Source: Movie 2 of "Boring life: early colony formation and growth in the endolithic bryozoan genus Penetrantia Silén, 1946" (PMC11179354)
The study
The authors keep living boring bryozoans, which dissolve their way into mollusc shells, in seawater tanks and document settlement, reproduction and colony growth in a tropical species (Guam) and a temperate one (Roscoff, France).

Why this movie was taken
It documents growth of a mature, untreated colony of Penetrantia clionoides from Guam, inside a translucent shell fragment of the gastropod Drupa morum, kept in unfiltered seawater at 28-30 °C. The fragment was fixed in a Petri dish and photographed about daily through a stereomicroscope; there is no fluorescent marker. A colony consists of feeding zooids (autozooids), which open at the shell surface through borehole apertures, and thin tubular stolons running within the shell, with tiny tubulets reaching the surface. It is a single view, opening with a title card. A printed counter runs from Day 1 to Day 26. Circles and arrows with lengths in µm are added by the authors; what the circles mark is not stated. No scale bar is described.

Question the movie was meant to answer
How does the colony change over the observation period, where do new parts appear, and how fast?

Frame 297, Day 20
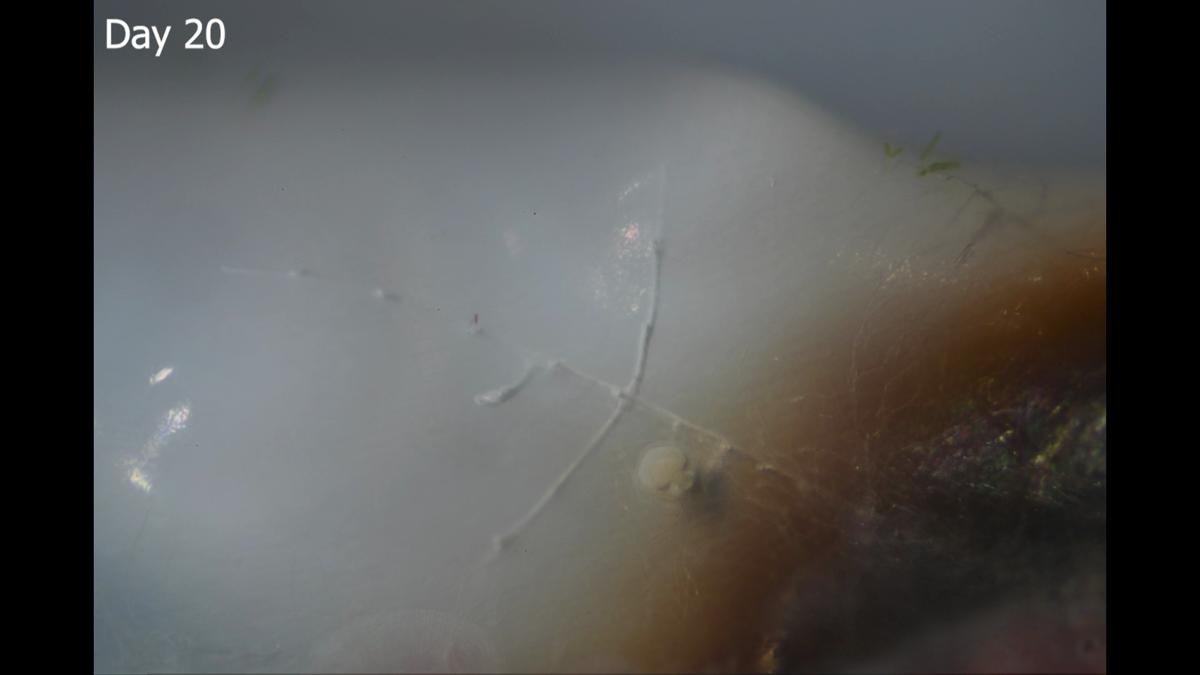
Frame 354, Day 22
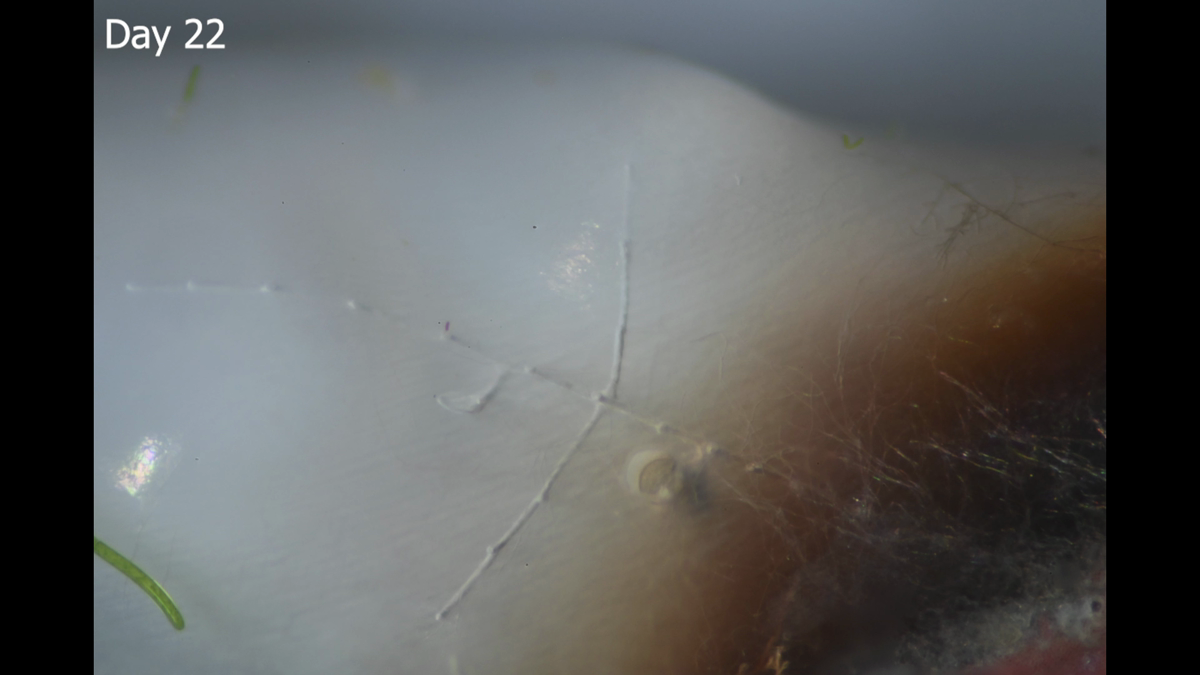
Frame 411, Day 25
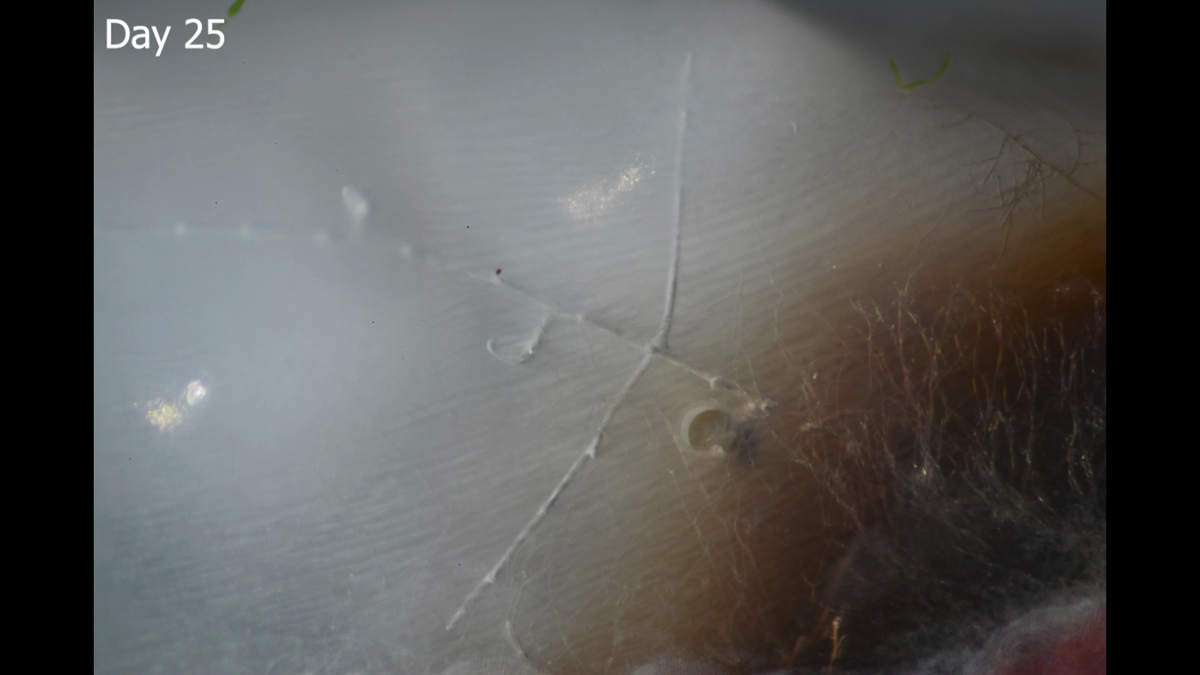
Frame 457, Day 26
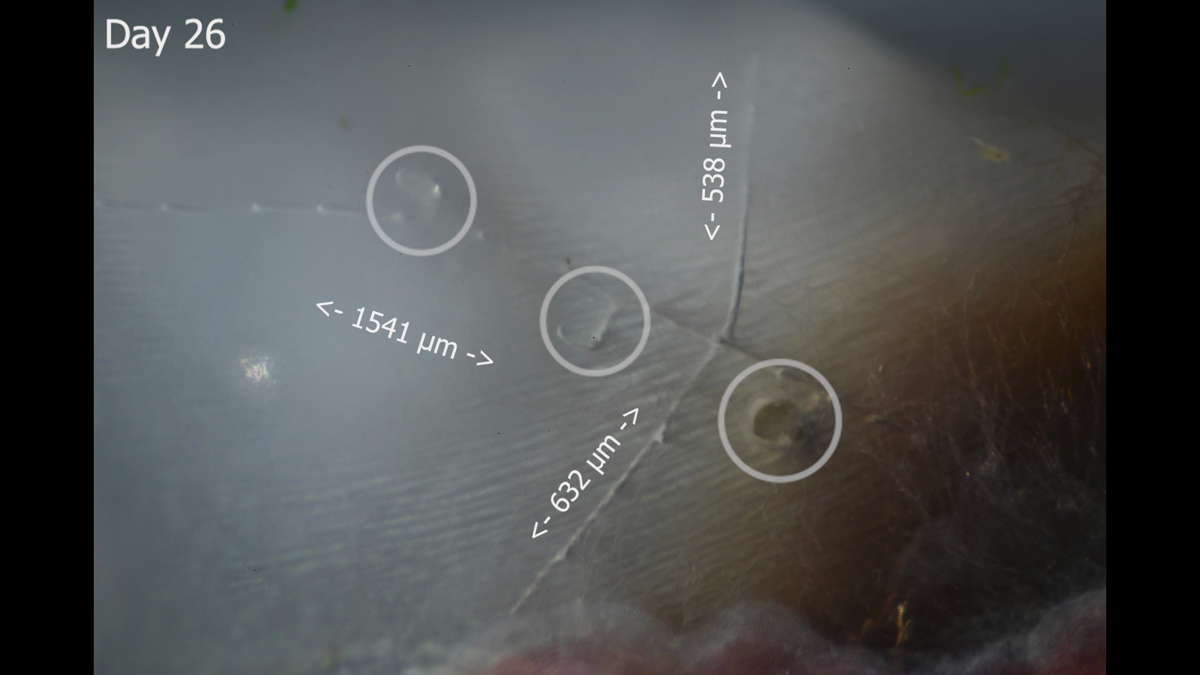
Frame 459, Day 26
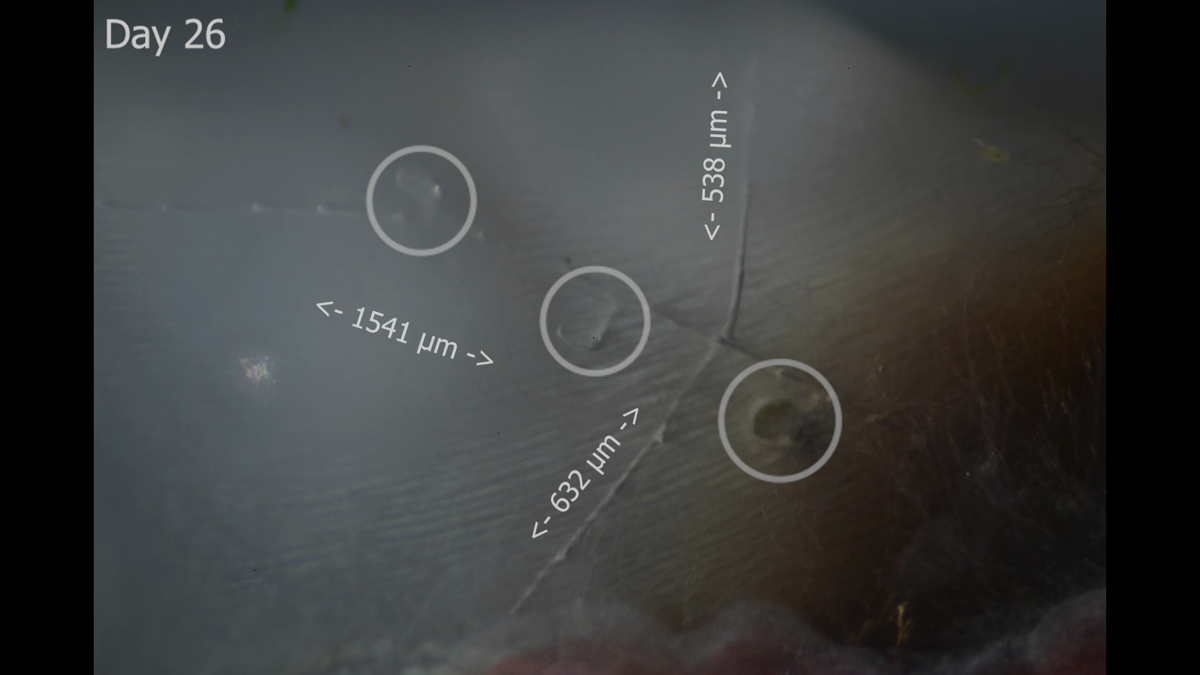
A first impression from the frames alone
Nodes seem to start as the bright end of the stolon itself, and the tip is caught at a future node site on several days. On Days 19, 20, 22 and 24 the stolon ends at a point that later holds a node. On Days 22 and 24 that end point is already a bright dot. On Days 21 and 23 the visible end lies roughly midway between two later node sites. Spacings match from day to day, so the nodes can be tracked. Between Days 20 and 24 about one node appears every two days, yet the intervals are unequal: one is roughly a third or more longer than its neighbours. This hints that nodes mark steps in time, or the ends of growth units, more than a fixed length. In a related species the notes cite septa dividing the stolon into units, which would fit. Making the tubulet at the tip before advancing would give the front a surface connection early. The cadence rests on few daily images, and Days 19 to 20 added a whole interval in one day, so a strict two-day clock is not supported.

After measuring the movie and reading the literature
Boring bryozoan's runner tip often ends at pore sites
In one colony of a shell-boring bryozoan, the visible end of the main runner was seen at or just short of each of the last seven surface-pore sites before the runner passed it, which fits pores made at the tip, but whether the tip really pauses there is untested.

Two tests that would decide the matter cannot be run here. No hourly focal stack exists to tell a real halt from a hidden new section, and septa cannot be seen. What follows is one main stolon in one colony, at one picture a day.

Penetrantia spreads through shell by a thin stolon that sends tubulets to the surface. The first reader thought the bright dots along it begin as its own end. Dots keep constant spacing from day to day. Against them, the end lies 0.90, 0.91, 0.99 and 0.98 of the way to the next dot on Days 19, 20, 22 and 24, and 0.51 and 0.59 on Days 21 and 23: six of six calls hold. Two of the four node days end in a compact dot, one in a faint spot, and one, Day 20, in a hooked end without a dot.

Over Days 10-24 the end was seen within a tenth of an interval of seven of seven node sites before the stolon passed them. At one site it is a hook, then a ring, then a ring-shaped node with stolon beyond. Three sites on the side stolons behave alike.

The paper's micro-CT of this colony shows the main stolon's end turned up as a tubulet under a surface pore, and Fig. 4G labels the dots tubulets. Against a general rule, the two side stolons taper in the same scan, and in Fig. 3 one young stolon's tip seems to pass a tubulet site before the tubulet is labelled.

The plan is already published: stolon sections that rise, end as tubulets and are followed by a new section that first dips (PMC10689564). What is left as new is the live sequence. The source passages, figures, Table 1, Fig. 6 and Fig. S1 that I opened do not report it.

A pause is weaker. Ten of 15 days lie near a node where steady growth gives about three; shuffled growth gives p=0.007. But a plain shift gives p=0.10, the first nine days alone give 0.06-0.08, tip-placement error cuts the count to about seven, and nine of 14 daily steps are ordinary half-interval steps.

Nodes as time marks are not supported: length follows days at least as well as node count (R2 0.985 and 0.975). The Roscoff movie could not be tested.

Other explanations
A. Visibility bias: a new section starts deep and is hidden at first, so the apparent dwell is optical. FOR: published sections dip basally first; parts beyond the last node are dim or blurred on 4 of 15 days; 2 of 14 daily steps are whole-interval jumps. AGAINST: ring on Day 15 and CT terminal tubulet are real; the end is seen mid-interval on 5 of 15 days; a full upper-side section is visible on Day 20. Not separable here. About 50% as the main cause of the dwell.

B. Steady growth of about 0.5 interval/day sampled daily. FOR: 9 of 14 steps are 0.39-0.60, and Days 20-24 fit it fully; p=0.10 under the shift null and 0.06-0.08 for Days 10-18 alone. AGAINST: 3 stalls and 2 jumps; 10 of 15 days near a node against 3.0 expected; the upper side stolon does not move on Days 20-22. About 25% for the whole record.

C. Tubulets added behind an advancing tip. FOR: Fig. 3 panels and schematics, tapered side-stolon ends. AGAINST: terminal CT tubulet and ring at the tip of the main stolon. About 17%.

D. Nodes mark equal times (two-day clock). FOR: N3 to N6 at Days 20, 22, 24, 26 despite unequal lengths. AGAINST: earlier days do not keep it; length fits time at least as well. About 6%.

E. Focus, glare or tilt artefact making false dots. AGAINST: constant spacing for up to 7 days and match to CT pores. About 2%.

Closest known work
Nearest, opened: PMC10689564, Penetrantiidae revision. The stolon is serrated; sections curve to the surface and terminate as tubulets; 'after each tubulet, the next stolon section starts', sometimes with a septum, dips basally to half its length and rises again. Mean interval 96 µm in P. clionoides, variable; one-pored septum just before the tubulet end in the Japanese species. Same: tubulet as end of a section, variable interval, septa. Left as new: only the live, day-by-day sequence in one colony, with the end caught at node sites.

PMC11024686 (keyword passages): P. japonica tubulet intervals 180-200 µm, septate stolons; static.
PMC11686985 (keyword passages): live growth of Immergentia; tubulets in figure labels, no tubulet timing in passages read.
PMC11258195 (keyword passages): Immergentia cystid appendage with tubulet and septum; static.
PMC11179354: source, opened, see above.
PMC4659590 (not opened, search abstract): hydroid stolon tip pulsations; different animal and mechanism.

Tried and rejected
Two-day clock: node count fits days no better than length (0.975 against 0.985).
Pause as a general rule: 9 of 14 daily steps are ordinary; the shift null gives p=0.10 and Days 10-18 alone 0.06-0.08; narrowed to 'may'.
Tip formation for all stolons: 1 of 3 CT ends clearly tubulet-ended and one ancestrula speaks against it; narrowed to this main stolon.
Septa: not visible in movie or CT rendering.
Absolute µm: printed bars and Fig. 4 scale bars disagree.
Movie 3: nodes unresolved.
Days 8-9: too few landmarks. Day 25 tip: off the crop.

